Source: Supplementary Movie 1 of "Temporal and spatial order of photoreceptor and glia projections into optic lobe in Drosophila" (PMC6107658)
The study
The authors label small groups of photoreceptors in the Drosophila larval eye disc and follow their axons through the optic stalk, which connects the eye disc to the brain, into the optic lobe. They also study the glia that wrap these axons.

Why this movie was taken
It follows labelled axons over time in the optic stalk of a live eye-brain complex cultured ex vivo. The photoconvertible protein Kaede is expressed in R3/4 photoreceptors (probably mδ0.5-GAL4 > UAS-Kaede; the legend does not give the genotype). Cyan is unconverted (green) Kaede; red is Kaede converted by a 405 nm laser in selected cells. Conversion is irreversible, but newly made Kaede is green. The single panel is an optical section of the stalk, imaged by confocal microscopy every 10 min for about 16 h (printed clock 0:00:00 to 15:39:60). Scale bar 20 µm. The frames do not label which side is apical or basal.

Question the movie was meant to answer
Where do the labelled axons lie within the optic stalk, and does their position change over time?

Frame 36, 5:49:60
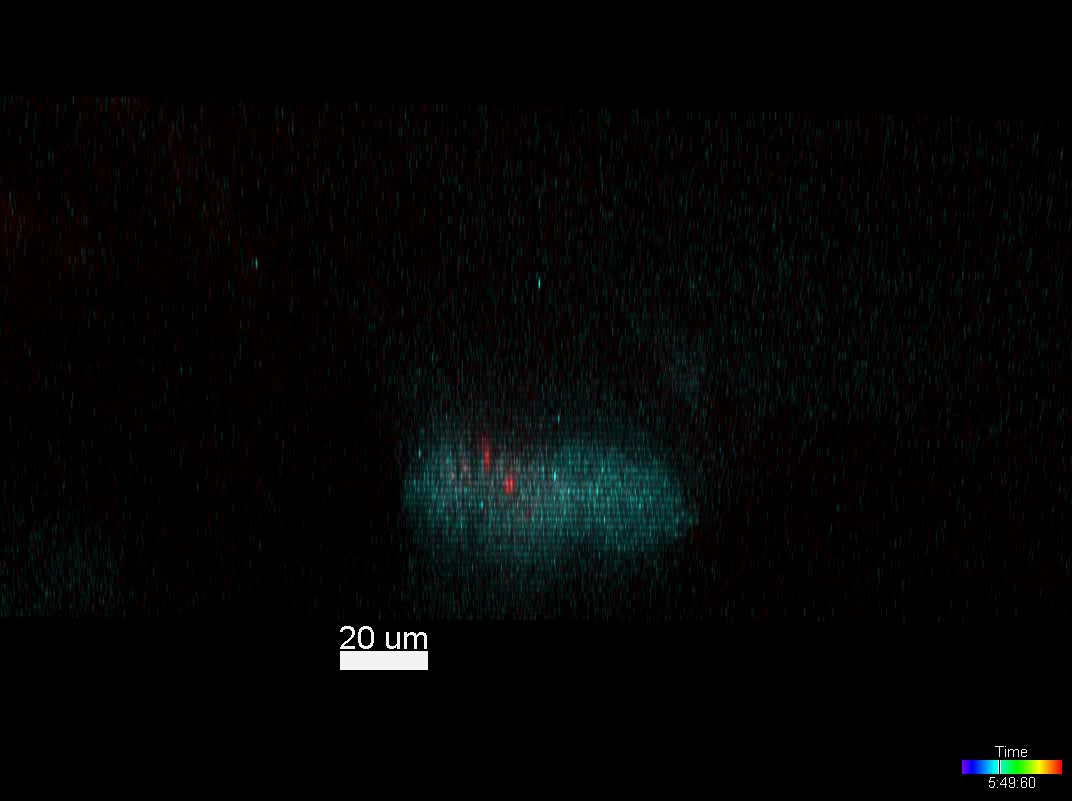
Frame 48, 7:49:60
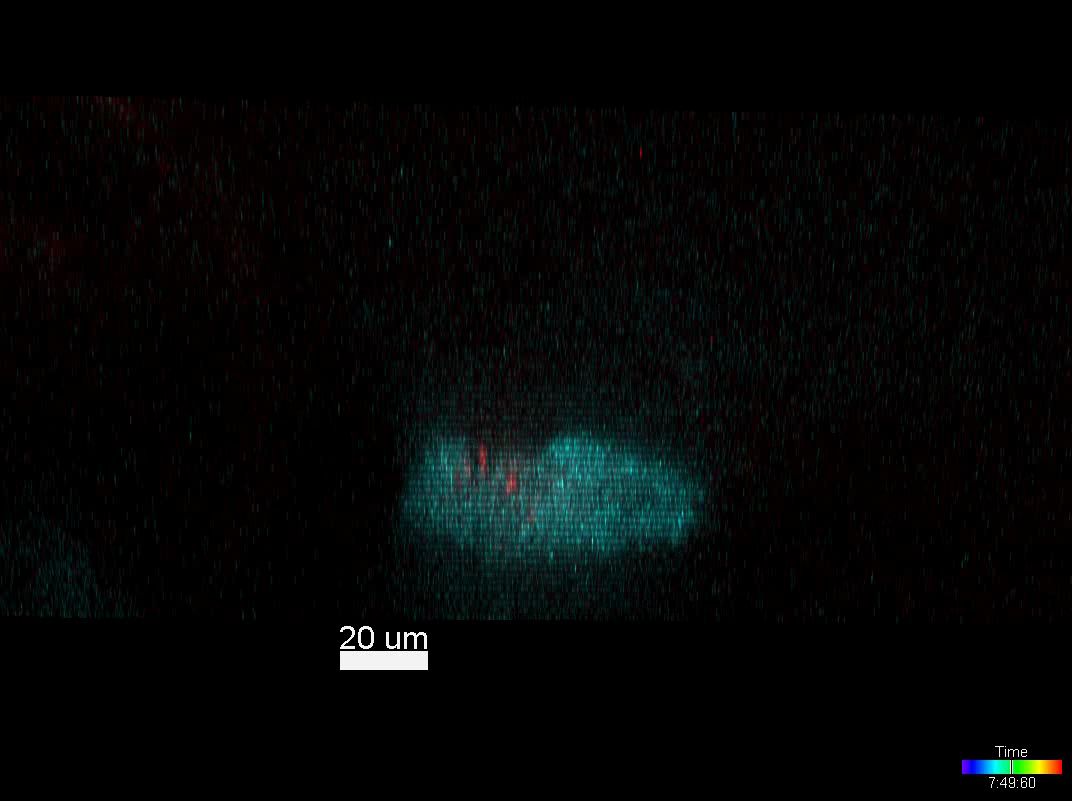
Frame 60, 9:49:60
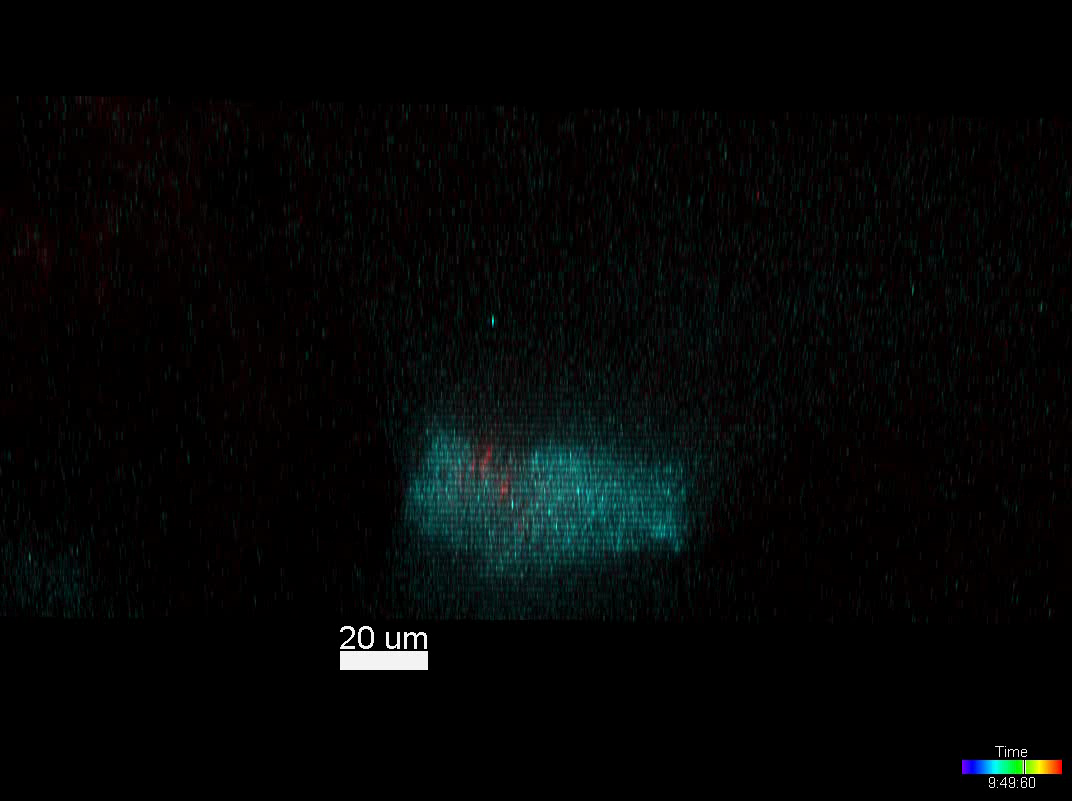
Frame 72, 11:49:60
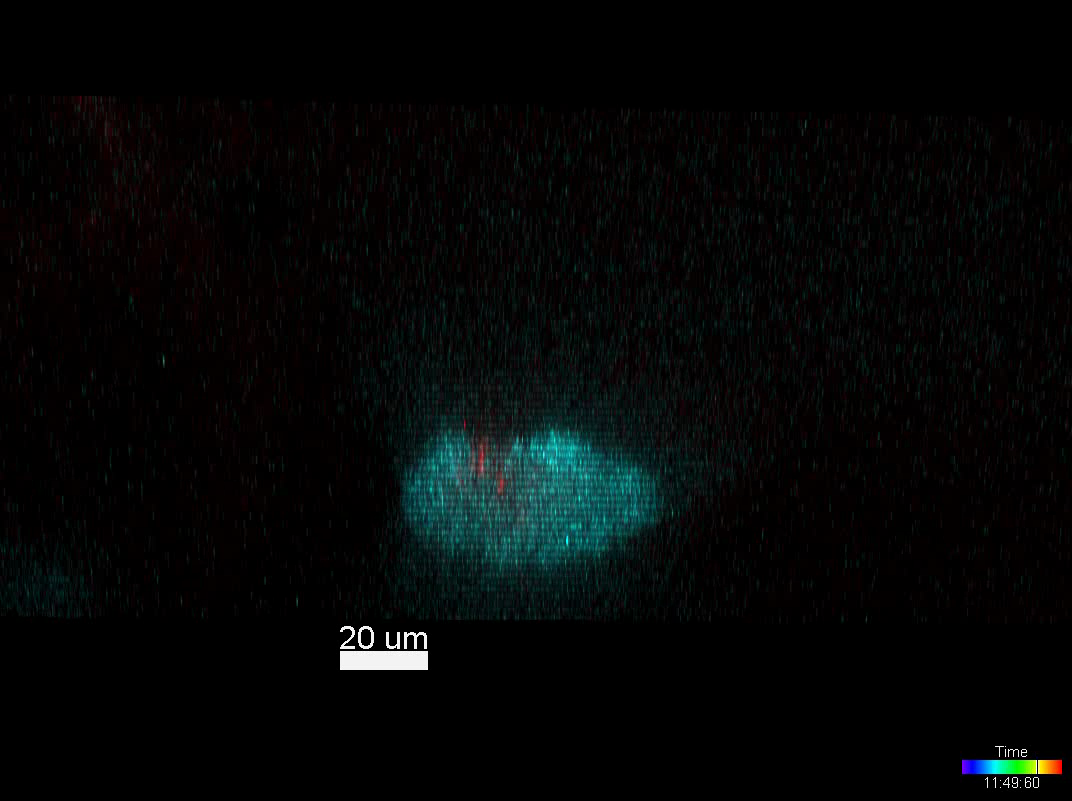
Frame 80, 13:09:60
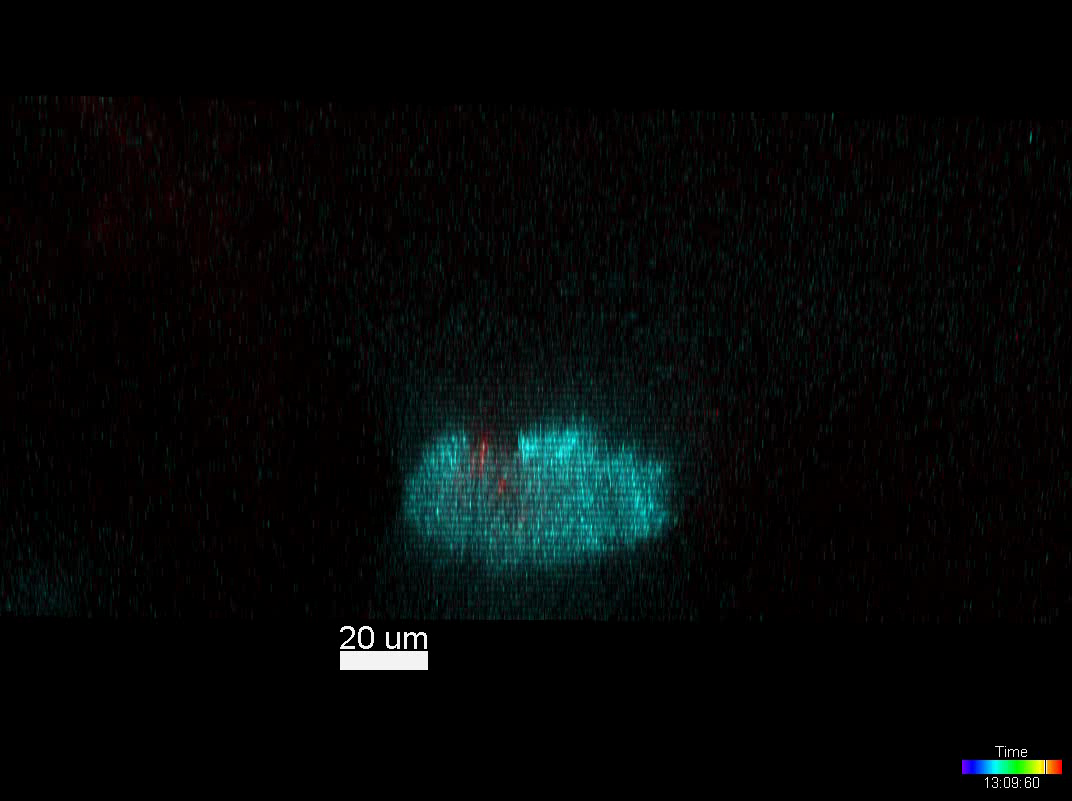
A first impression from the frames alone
The cohort's own zone stays poor in fresh Kaede while its neighbours brighten. Frames: unconverted Kaede brightens strongly beyond the cohort and moderately on its near-edge side, but the strip holding the converted bundles stays dim and becomes a recess. Established: conversion uses up green Kaede, and new synthesis should restore it in the same axons. Inference: the notch may not be glia at all. It may be a conversion shadow, left by R3/4 axons whose enhancer has largely switched off, so little fresh Kaede refills them over about 10 h. Rising green elsewhere would then come mainly from younger, still-expressing axons, and the green-to-converted ratio would work as an axon age map. Unlabelled axons or glia filling the notch remain alternatives.

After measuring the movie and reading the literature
Dim cleft deepens as neighbouring nerve fibres brighten
In one cultured fly optic stalk, the strip holding the laser-marked nerve fibres gained less green label than the fibres on either side over about 10 hours, but the marked fibres themselves did regain green, so the dim strip is not simply a shadow left by the laser.

What cannot be settled comes first. The movie has no glial or pan-axonal label, no parent cell bodies and no unconverted control stalk, and only one disc was filmed. The cause of the dim strip is therefore inferred.

The pattern itself is real in this 1 of 1 movie. From frames 34-41 to 87-95, mid-depth green rises 1.21-fold in the zone holding the converted bundles, against 1.60-fold on the near flank and 1.86-fold in the lobe; at the broad face the lobe rises fivefold. Another band gives a milder deficit for the cohort, 1.42-fold. The baseline follows a global intensity step, and saturation, shading and bleed-through do not account for the contrast.

A lasting conversion shadow is unlikely. The zone was the greenest of the three when the movie began, with bundles already red. All three tracked bundles regain green, by 1.27- to 1.37-fold, and none ends with a clear dip against its flanks (0.97, 0.99 and 1.08). Some measurements go the other way. Bundle C is 10-16% dimmer than its flanks through frames 10-82, bundle D is briefly dim, and bundle A loses an early lead. A small, healing shadow therefore exists in at least one bundle, which also shows that the test can see one. It is too small and narrow to make an 11 um strip, since the authors converted single cell pairs incompletely. Correlation of red haze with green growth is inconsistent over time.

The recess is partly shape. A narrow dip is present from the first frames, the lobe's surface climbs about 10 um, and the cohort's surface hardly moves. Comparable but narrower gaps appear in both Kaede stalk sections of Fig 1 and in three control sections stained for all axons, where no conversion is described. I favour a pre-existing cleft exaggerated by its neighbour, at about 50%. Shape does not explain the lower gain inside labelled tissue.

That remainder could be a lower supply of new Kaede to older, central axons. Mature-axon stain is apical-central, which fits; deep axons, youngest by the paper's map, gain far less than the superficial lobe, which does not. I give this 18%.

The paper reports green recovery after conversion, and the nearest paper opened shows it in carpet glia. New here is only the unequal gain across one stalk. Supp Fig 3, from this disc, could not be displayed. Movie 2 lacks Kaede.

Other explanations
1. Conversion shadow (about 15%). AGAINST: no zone-wide green deficit in frames 1-3 though bundles were already red; 3 of 3 tracked bundles regain green (x1.37, x1.27, x1.37); no bundle ends with a clear local dip (centre/flank 0.97, 0.99, 1.08 at frames 87-95; controls 1.01-1.03, sd 0.07-0.10); single R3/4 pairs were hit, with residual green left at the powers used. FOR: bundle C (1 of 3) is dimmer than its flanks at frames 10-82 (0.84-0.90; control 1.01, sd 0.04 at frames 56-62), and bundle D only at frames 10-18 clearly (0.76), so the test can detect a shadow and a small one exists. Bundle A falls from 1.64 to 0.89-0.97, i.e. it lost its lead over its flanks. Bundle gain is also below the lobe's. Block correlation of red/green with later green growth is -0.42 overall at frames 88-95 (-0.21 haze only) but +0.12 (n.s.) and +0.28 at frames 67-75: inconsistent.
2. Less new Kaede in older central axons, independent of conversion (about 20%). FOR: mid-depth deficit; mature-axon stain lies apical-central (Fig 7C). AGAINST: deep axons, youngest by the paper's map, gain far less than the superficial lobe; posterior R3/4 cells are bright in Fig 1B,E (perdurance possible).
3. Section or tissue shift alone (about 15%): outline and area change while bundles stay; cannot be excluded from one section. Bolwig's nerve in the cleft: untested.

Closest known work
Nearest: PMC5042436 (opened, passages), same lab: Kaede in a carpet glial cell, nearly complete conversion, green slowly recovers by new synthesis, red slowly decays. Same: recovery of green after conversion. Different: one glial cell, no axons, no regional comparison. PMC6107658 (opened): this movie's paper; states recovery, shows stalk gaps. PMC8722191 (opened, passages): wrapping glia extend through the stalk; Bolwig's nerve is pre-existing; no Kaede. PMC2872819 (opened, passages): comparison of photoconvertible proteins, no such map. Left as new: only the unequal green gain across one stalk section, cause unknown.

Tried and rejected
Saturation, red bleed, the global intensity step, horizontal drift and simple shading do not explain the contrast. The red-haze correlation changes sign with time and supports neither side firmly. I withdrew two of my own claims: that bundles regain at least as much as their zone (true only against a matched band, x1.41 and x1.34 against x1.42; one of my figures had mixed bands), and that bundle A stays greener than its flanks (true only to about frame 52). Searches found no comparable age map.

